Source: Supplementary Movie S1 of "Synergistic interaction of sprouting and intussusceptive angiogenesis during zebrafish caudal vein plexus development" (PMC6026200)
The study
The authors film the caudal vein plexus (CVP), a venous network in the ventral tail of living zebrafish embryos. They study how it grows and is remodelled, and whether blood flow matters, using live imaging, electron microscopy, flow simulations, drugs and morpholinos.

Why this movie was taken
It gives the overview of blood flow in the developing CVP between 24 and 42 hours post fertilization (hpf). No drug or morpholino test is mentioned for it. The line is probably Tg(fli1a:eGFP)y7, in which green marks endothelial cells, the cells lining vessels. The orange-brown image is probably transmitted light; blood cells carry no stated label. The methods describe fluorescence stereomicroscopy of embryos mounted in agarose and treated with PTU against pigment. The file opens on a whole embryo, head right, of unprinted age, and ends on a tail close-up labelled 42hpf. It is probably a series of flow clips at different ages, not one continuous time-lapse. Frame interval and scale are not given.

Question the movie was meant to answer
Where in the CVP does blood flow at each age, and does this change between 24 and 42 hpf?

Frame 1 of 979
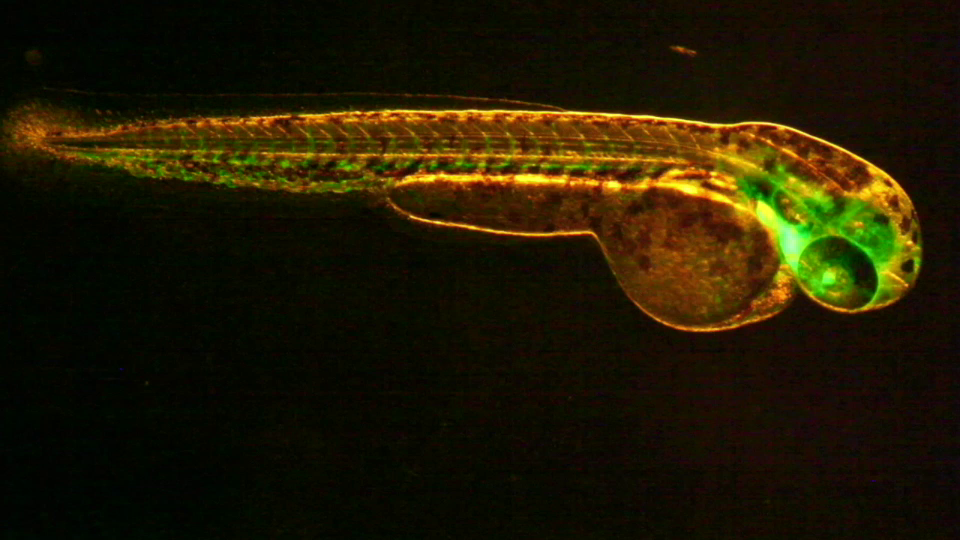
The embryo's circulation is a closed loop: the heart drives blood into the dorsal aorta, which runs tailward beneath the notochord, and blood turns back near the tail end into the caudal vein and its plexus, then heads forward through the posterior cardinal vein and across the yolk to the heart. In zebrafish generally, the caudal vein plexus (CVP) starts forming at about 24 hpf, as endothelial sprouts grow ventrally from the vein and neighbouring tips fuse into a mesh; redundant loops are later lost, and central branches serve as a blood stem cell niche (PMC10706262). The movie asks which of those channels carry blood at each age, since a lumen can exist before it is perfused.

Here the embryo already has an extended, straight trunk and a yolk extension, so it is probably well past 24 hpf. The presumed fli1a:eGFP signal marks patchy endothelium along the ventral tail behind the yolk extension, where the CVP lies, and fainter vessels between the somites. The strong signal behind the eye probably includes pharyngeal neural crest, which fli1a also labels, so it is not all vessel. The granular crescent between the yolk and the eye lies where the heart sits, so it is probably the heart filled with blood cells. A single frame cannot show it beating or show flow.

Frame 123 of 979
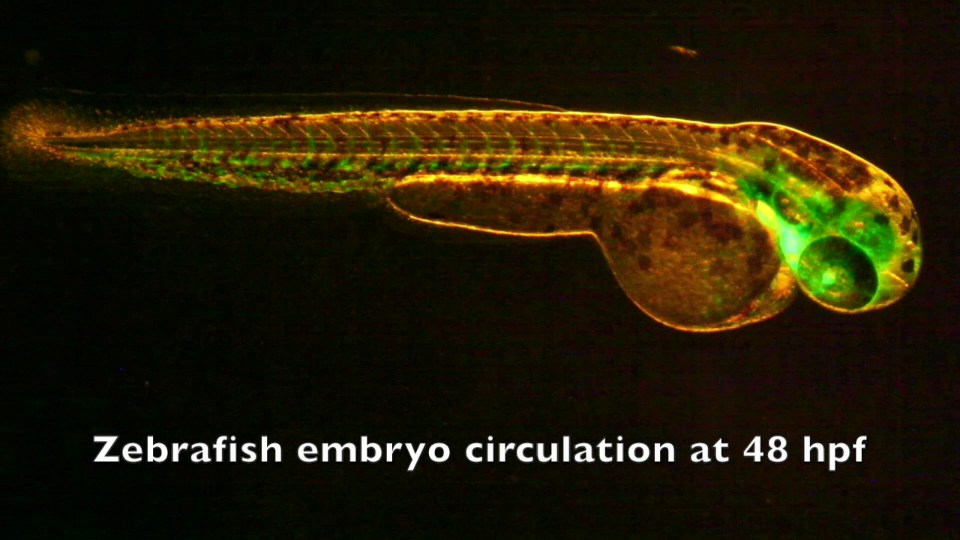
The embryo is at 48 hpf by its caption, older than the 24 to 42 hpf series, and its circulation is running. The heart, between the yolk and the eye, fills and empties rhythmically, with granular blood shifting between its chambers about once every 13 to 14 frames. This clip therefore shows the mature working loop for orientation, not the first perfusion of the plexus.

In the tail, texture streams along two lines. The dorsal aorta under the notochord carries blood tailward almost to the tail tip. There the path turns, and blood returns headward along the ventral edge of the plexus. Between these two streams the labelled mesh is nearly still, so most blood cells bypass its middle. This matches other work, in which most circulating cells at 48 hpf are confined to the aorta and the most ventral venous branch (PMC10706262). The still mesh could carry plasma or occasional cells.

The vessel pattern does not change, as expected over seconds, because endothelial sprouting and pruning take tens of minutes to hours.

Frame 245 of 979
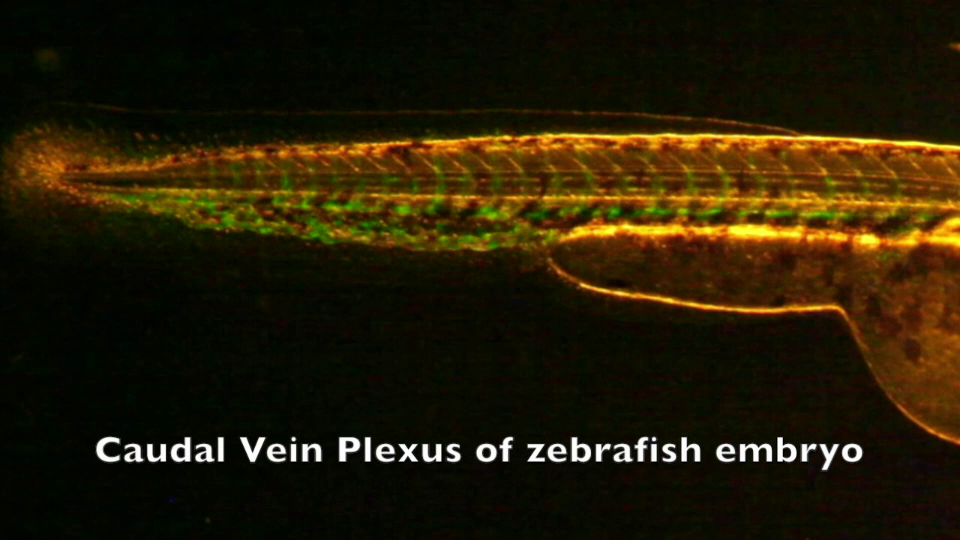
The tail's venous bed differs along its length, and so does its use. Behind the yolk extension, labelled endothelium forms a deep, patchy mesh below the axial vessels, the CVP named in the caption. Above the yolk extension it narrows to a thin band, where the posterior cardinal vein normally receives the plexus's blood. A mesh offers returning blood many parallel paths, but here texture moves strongly only in the aorta and along the mesh's ventral edge. One channel has thus become dominant, and the dark gaps above it are not visibly carrying cells. In other work, growing differences in flow between neighbouring branches accompany pruning of the slower one (PMC8318303).

The tail enlarges only because the view zooms in. The same mesh and the same vessels between the somites persist, so no growth or remodelling is evident. The heart keeps filling and emptying while the view still includes it, so the streams are driven throughout.

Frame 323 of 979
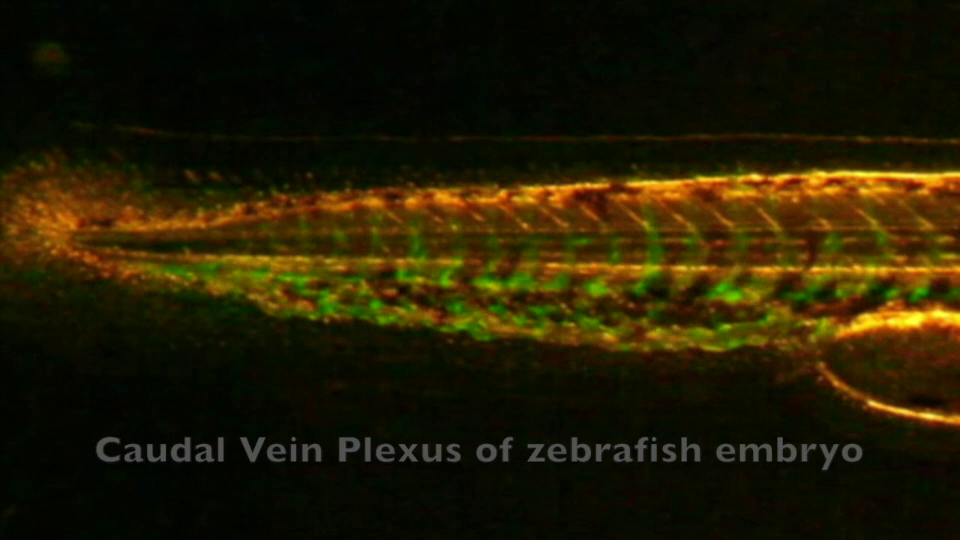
The plexus keeps the same architecture while the view closes in on it, so the endothelium is not visibly growing or being pruned. At higher magnification its layers can be matched to flow. The dorsal aorta streams just beneath the notochord, and a separate ventral strand of the plexus streams along the lower border. The labelled upper band and the dark, reddish space between them stay almost still. The ventral strand is therefore the perfused caudal vein at 48 hpf. In other work this ventral part forms by BMP-dependent sprouting (PMC7518251).

Blood turns from aorta to vein near the tail tip, and a short second limb joins the ventral strand partway along. Toward the yolk extension the strand rises to meet the posterior cardinal vein, where bright tissue hides further movement. The middle space is thus probably tissue or poorly perfused channels; other work describes unpruned central branches there that house blood stem cells (PMC10706262).

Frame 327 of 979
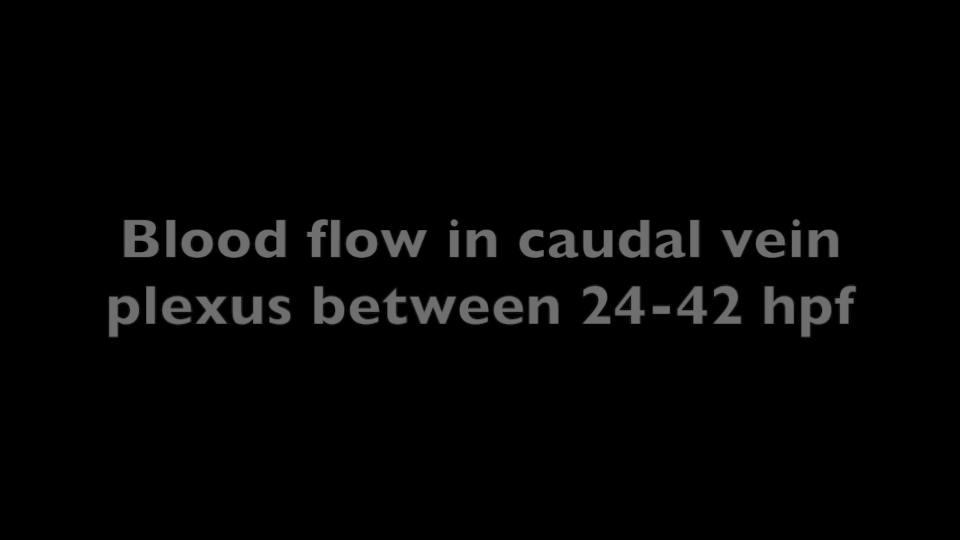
The embryo is not shown here: a title card ends the 48 hpf orientation clip and introduces flow in the plexus between 24 and 42 hpf, so nothing about the vessels or blood can be read from the change. The next tail should be younger than the one just seen, and a simpler venous bed there would mean a plexus not yet built, not one that has regressed.

The announced window matters because, in zebrafish generally, circulation starts at about 24 to 26 hpf, close to when endothelial cells begin sprouting ventrally from the caudal vein. Early blood would therefore be expected to take a simple route, out along the dorsal aorta and back through the caudal vein, with new channels able to carry it only once their sprouts have fused, opened lumens and joined the loop. Whether flow spreads evenly or favours certain channels is what the coming clips must show.

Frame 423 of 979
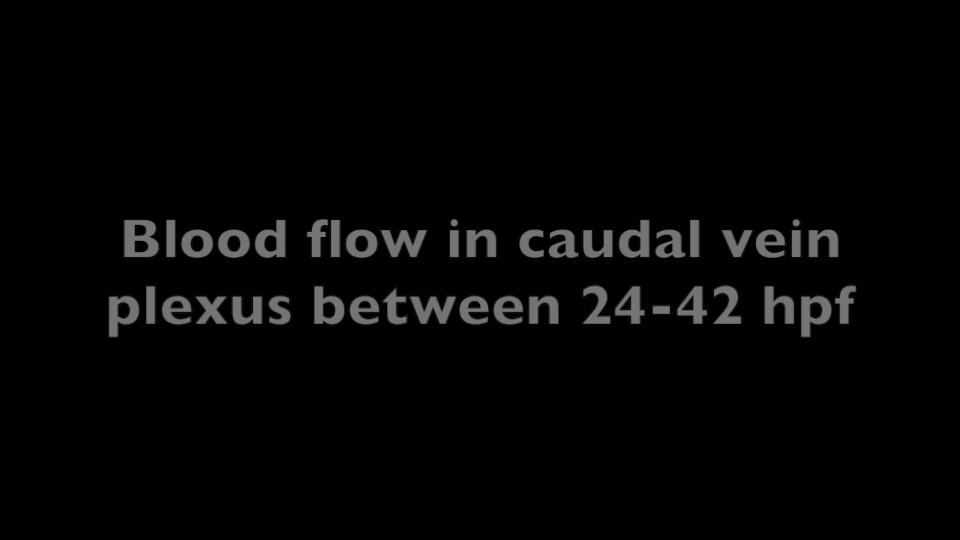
No tissue is in view: the title card stays up throughout and is only now fading, so this stretch says nothing about how the plexus grows or carries blood. The card also does not stand for any known developmental time, so the change from the 48 hpf tail to the next one cannot be read as a rate.

When the younger tail appears, two things need to be judged separately: whether endothelium outlines a channel, and whether blood cells move through it. Labelled endothelium alone could be a solid sprout or an empty lumen. Moving cells would show that a channel is open and connected at both ends, although a channel carrying only plasma could be perfused without showing any.

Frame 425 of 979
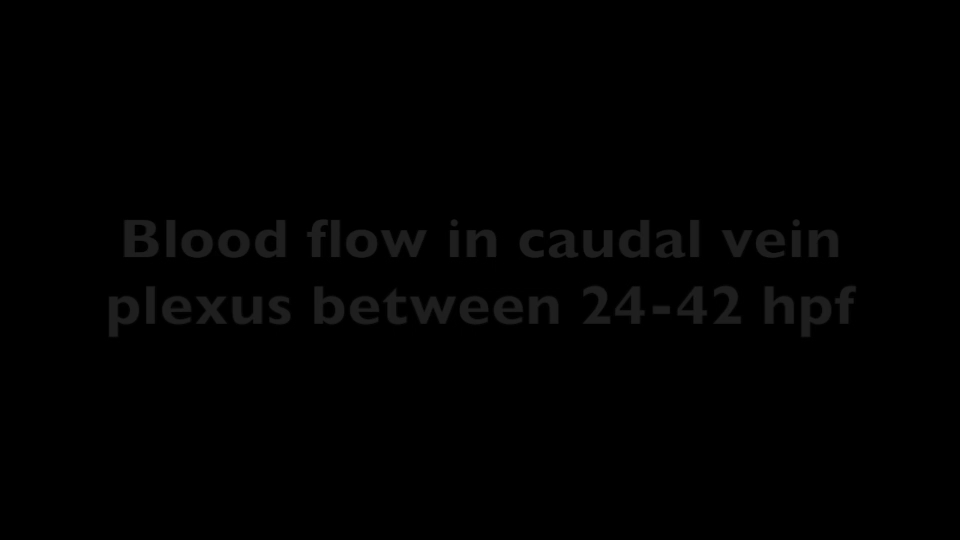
The embryo is still out of view: only the title card is present, now almost faded out, so this interval carries no information about endothelial growth, lumen opening or blood flow in the plexus. The darkening is an editing fade and should not be read as loss of endothelial signal or of circulation.

The 48 hpf tail therefore remains the only anatomy seen so far. It showed a layered venous mesh in which blood streamed back along the ventral edge while the middle stayed still. The first tail of the 24 to 42 hpf series will be the earliest point for comparison. If it comes from near 24 hpf, it may show little or no moving blood, because circulation in zebrafish generally begins at about 24 to 26 hpf; stationary blood cells there would probably mean that circulation had not yet started, rather than that a channel was blocked.

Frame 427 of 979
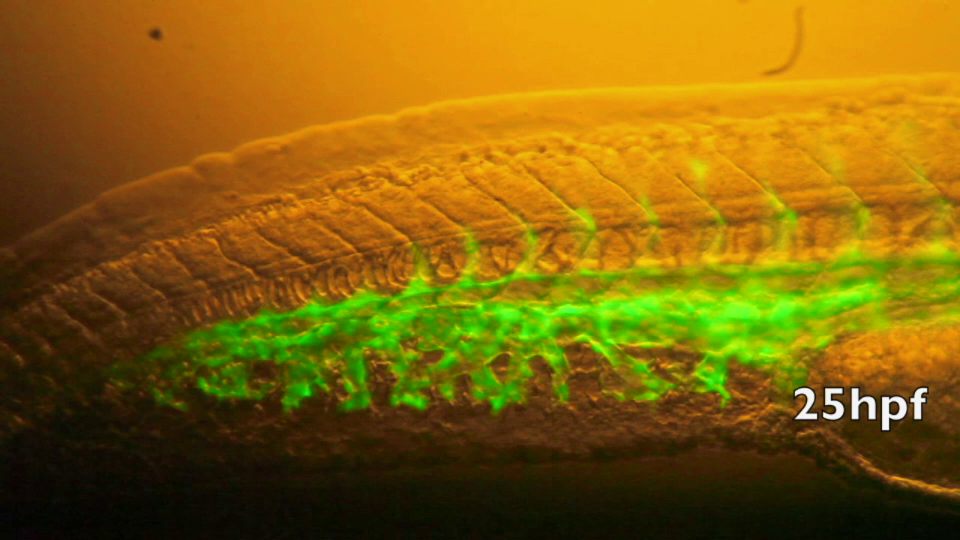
At 25 hpf the caudal vein is already building its plexus. Below the continuous band of endothelium that contains the vein, many fli1a-positive processes project ventrally. Some appear to end separately at a similar depth, while others are bridged into small loops, so sprouts are probably beginning to fuse. Sprouting must have begun before this time point.

The thinner strand under the notochord is probably the roof of the dorsal aorta, with the paler stripe just below it as the lumen. Intersegmental sprouts rise from it along the somite boundaries, climbing higher toward the head and missing from the rearmost somites, in keeping with the head-to-tail order of trunk maturation. In other work, aortic sprouting depends on VEGF, and venous sprouting in the plexus on BMP (PMC7518251).

Open-ended sprouts cannot carry through-flow, so any early circulation would probably favour the vein itself. This first frame of the clip cannot show whether blood moves.

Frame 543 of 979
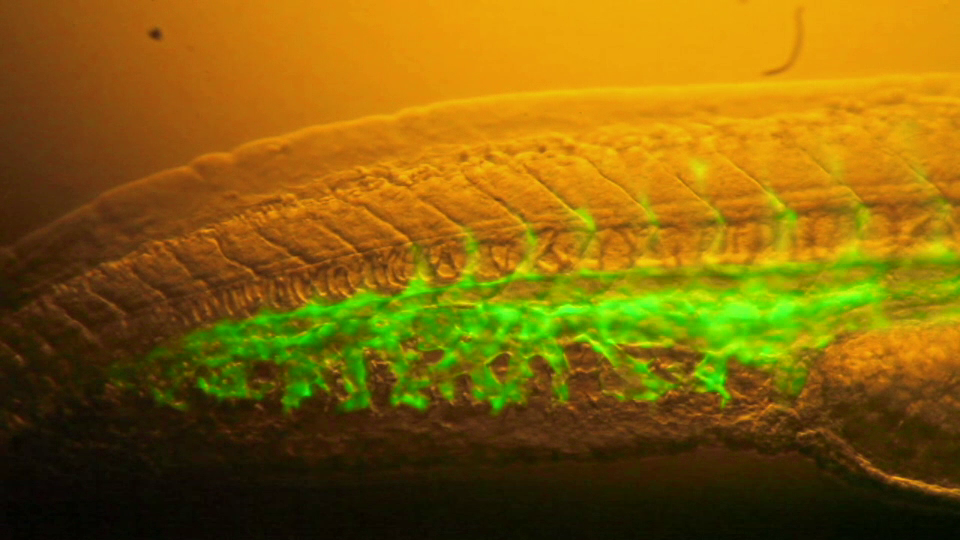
Blood already circulates at 25 hpf, in one simple hairpin loop. Texture streams tailward along the pale stripe that is the dorsal aorta, turns down about six somites behind the yolk extension, near the rearmost intersegmental sprouts, and runs back headward in the caudal vein, just above the ventral sprouts. At the turn individual cells can be followed as they round the bend and speed up into the vein.

Beyond the turn, the rear half of the labelled bed shows no moving blood, and neither do the ventral sprouts or their small loops. Endothelium has thus been laid down ahead of visible perfusion, both tailward and ventrally. These parts are probably still solid, closed or unconnected, although plasma flow would be invisible. The bright endothelium between the aortic and venous streams is also nearly still, so it forms tissue or walls between them.

Each ventral process and intersegmental sprout keeps its length and bridges. That fits a recording of seconds, too short for endothelial cells to extend or fuse visibly, so sprouting has not necessarily stopped.

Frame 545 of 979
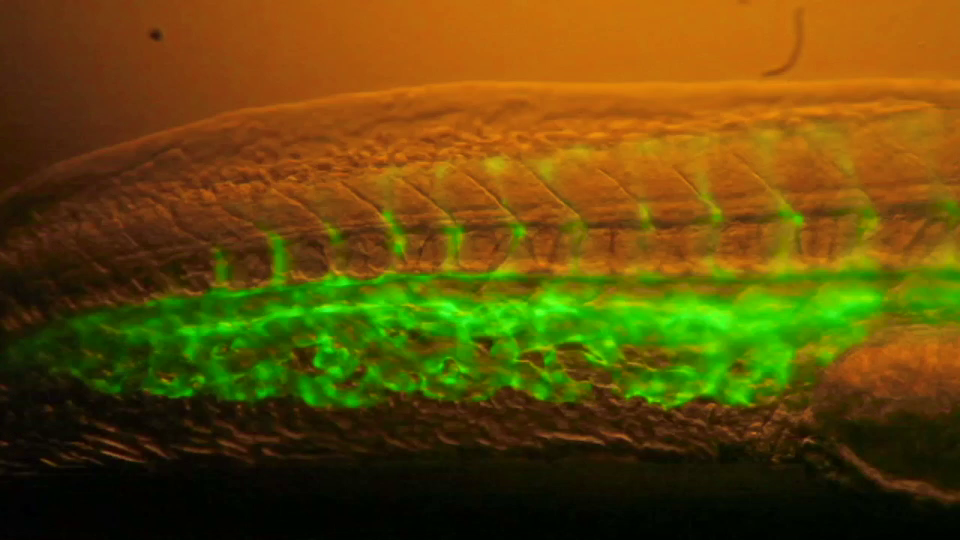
The plexus has passed from a row of ventral sprouts to a nearly continuous mesh, but across a cut to an older clip, so neither the growth itself nor its rate was filmed. No age is visible yet, and this may be a different embryo. Processes that ended separately at 25 hpf are replaced by endothelium joined along a common ventral border, enclosing small gaps. Behind the yolk extension the bed is not clearly deeper, so it has mainly filled in through sprout fusion and probably added endothelial cells; toward the tail tip the labelled bed also looks broader.

Intersegmental sprouts now occur in more posterior somites, and those further forward reach higher, which supports real maturation in the same head-to-tail order. Fine oblique streaks in the ventral fin fold are probably developing actinotrichia.

Joined loops could offer blood parallel routes below the vein, but the gaps may be tissue islands as well as lumens, and this single view of the clip cannot show which channels flow.

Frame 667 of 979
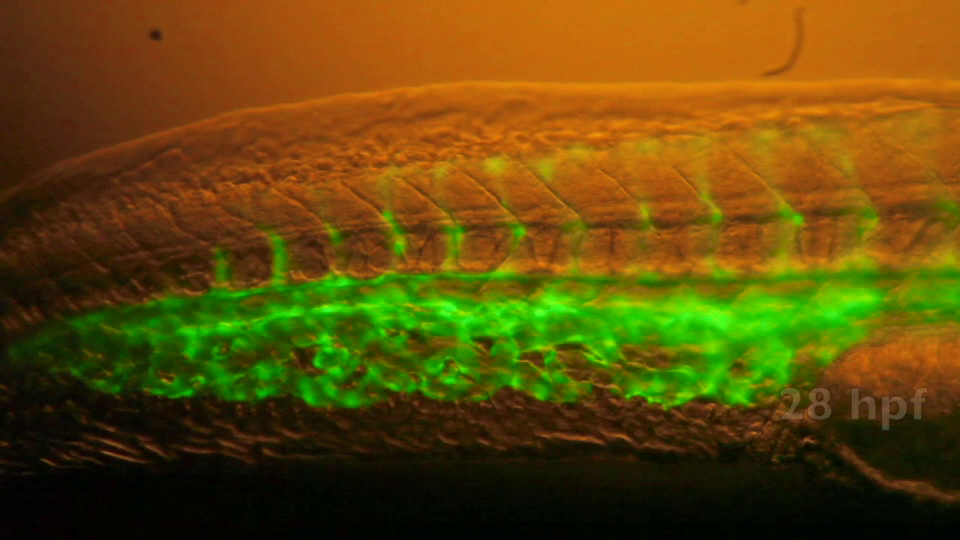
At 28 hpf, an age the caption now gives, blood reaches much farther into the tail and has entered the new mesh. The aortic stream runs tailward to about ten somites behind the yolk extension, compared with about six at 25 hpf, before it turns. It returns headward not along a straight vein but through a winding channel that dips into the ventral mesh and splits around a tissue island. Sprouts that fused within those three hours have therefore opened into connected, perfused lumens, if the two embryos are comparable.

Nearer the yolk extension the return divides. An upper branch carries a continuous headward stream into the posterior cardinal vein, while a lower side branch carries blood in bursts and fades before its outlet can be traced. Much of the ventral border and the rearmost bed still show no moving blood, so perfusion trails behind the endothelial network.

The bright band directly below the aorta is nearly still. The endothelial bridges, gaps and intersegmental sprouts hold their places, as expected over seconds.

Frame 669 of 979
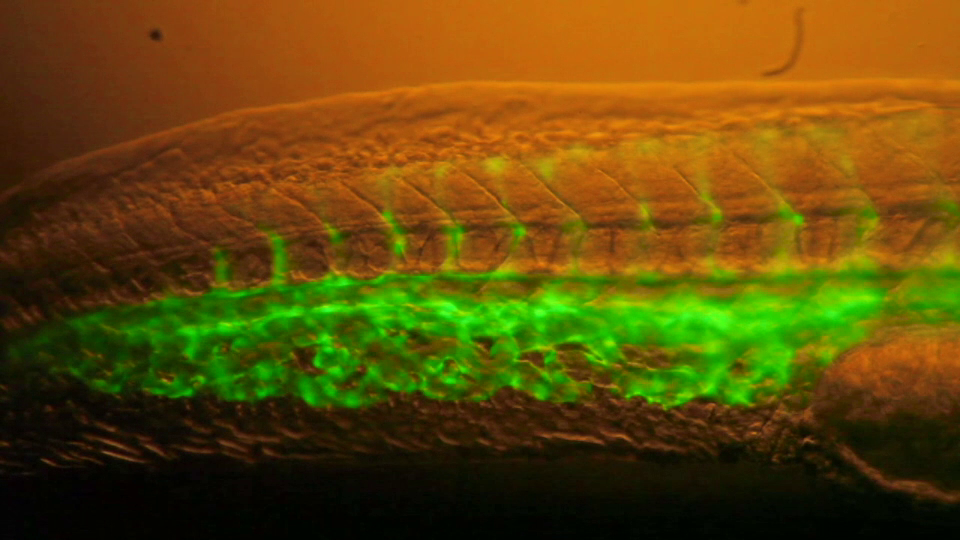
Blood keeps streaming through the 28 hpf loop, even between these neighbouring frames: texture changes strongly in the aorta and the winding venous channel, while the muscle above barely alters. The endothelial bridges, enclosed gaps and ventral border stay where they were, since this is far too short for endothelial cells to migrate, fuse or open a lumen.

The front end of the bed, now clear of the caption, shows the ventral mesh stopping at the rear of the yolk extension, with labelled endothelium continuing forward only as a narrower band above it. That band is probably the start of the posterior cardinal vein, and the returning stream rises into it. All blood leaving the plexus must converge there. The lowermost mesh next to the yolk extension shows little moving blood, so its link to this outlet is probably not yet open or carries few cells.

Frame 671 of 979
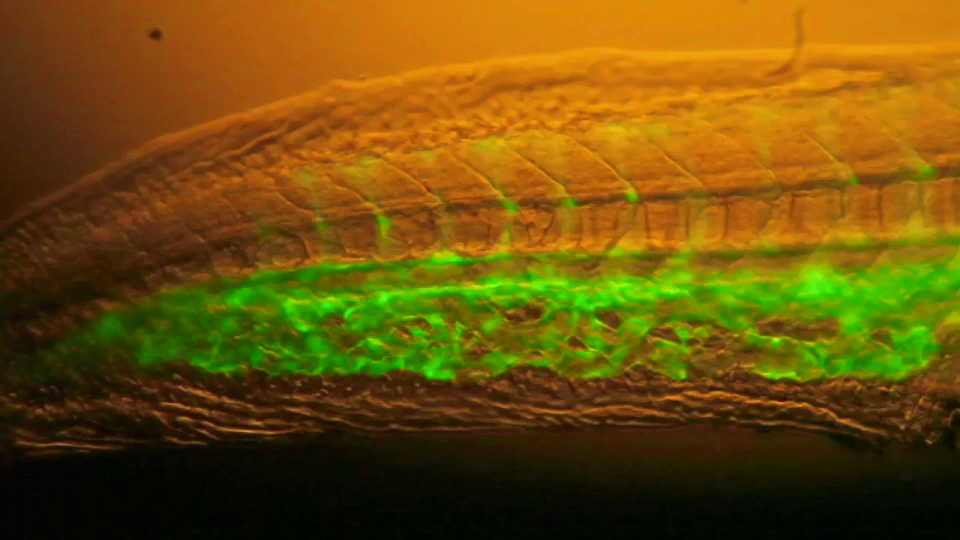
The plexus now looks more like a set of separate, branching channels, but this is a cut to another clip, presumably older and perhaps another embryo, so the remodelling itself was not filmed. At 28 hpf the endothelium was thick and patchy toward the yolk extension. Here thin labelled walls frame rounded, unlabelled gaps along more of the bed, and paler, weakly labelled areas lie between them. The gaps resemble the unlabelled tissue below the plexus and are probably tissue islands, while the paler areas may be lumens under flattened endothelium. Sharper focus could explain part of this contrast.

A bright labelled band still runs above the mesh, separated from the thin strand beneath the notochord by the aortic lumen. At 28 hpf this band was nearly still and blood returned through the mesh below it, so the band is better read as the tissue between artery and plexus than as a direct vein. Which of the channels around the islands flow cannot be judged from the first view of this clip.

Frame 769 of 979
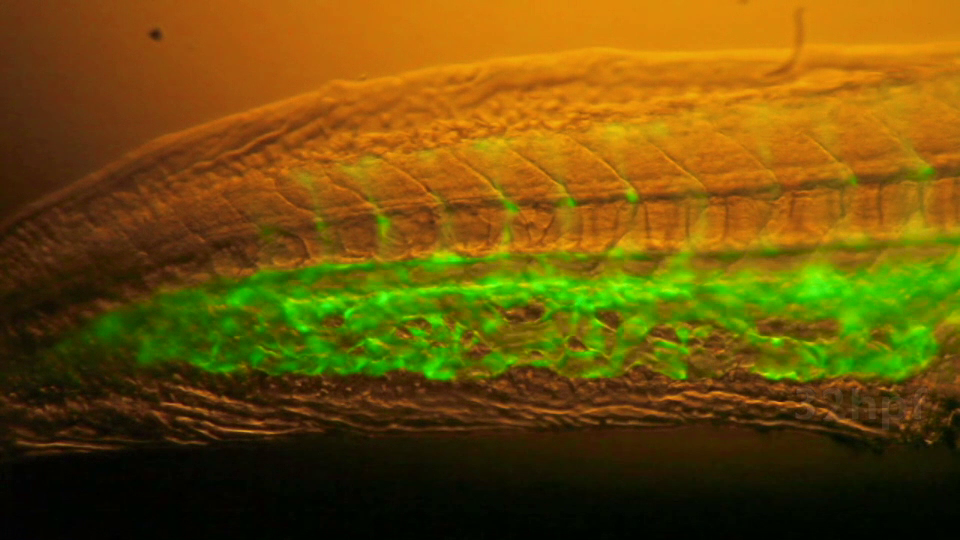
At 32 hpf, the age the caption now gives, blood flows through a chain of loops. The aorta carries it tailward in rhythmic surges, roughly one every ten frames as expected of a heart-driven stream, to about eleven somites behind the yolk extension. The return path then winds through the mesh, splitting around several islands and rejoining, so parallel dorsal and ventral branches are perfused. Moving blood now fills over a quarter of the labelled bed, against about a sixth at 28 hpf, and takes up dorsal and ventral halves about equally. Cells in these short winding branches are too fast and mixed for their direction to be measured; the loop implies headward.

The unlabelled gaps are still while blood passes around them, which supports reading them as tissue islands, including a long one near the yolk extension. The paler areas between them stream, so they are lumens. Islands can form where fusing sprouts enclose tissue or where pillars split a lumen; this clip cannot tell which.

The bright band under the aorta and the bed beyond the turn remain nearly still. The endothelium itself does not rearrange over these seconds.

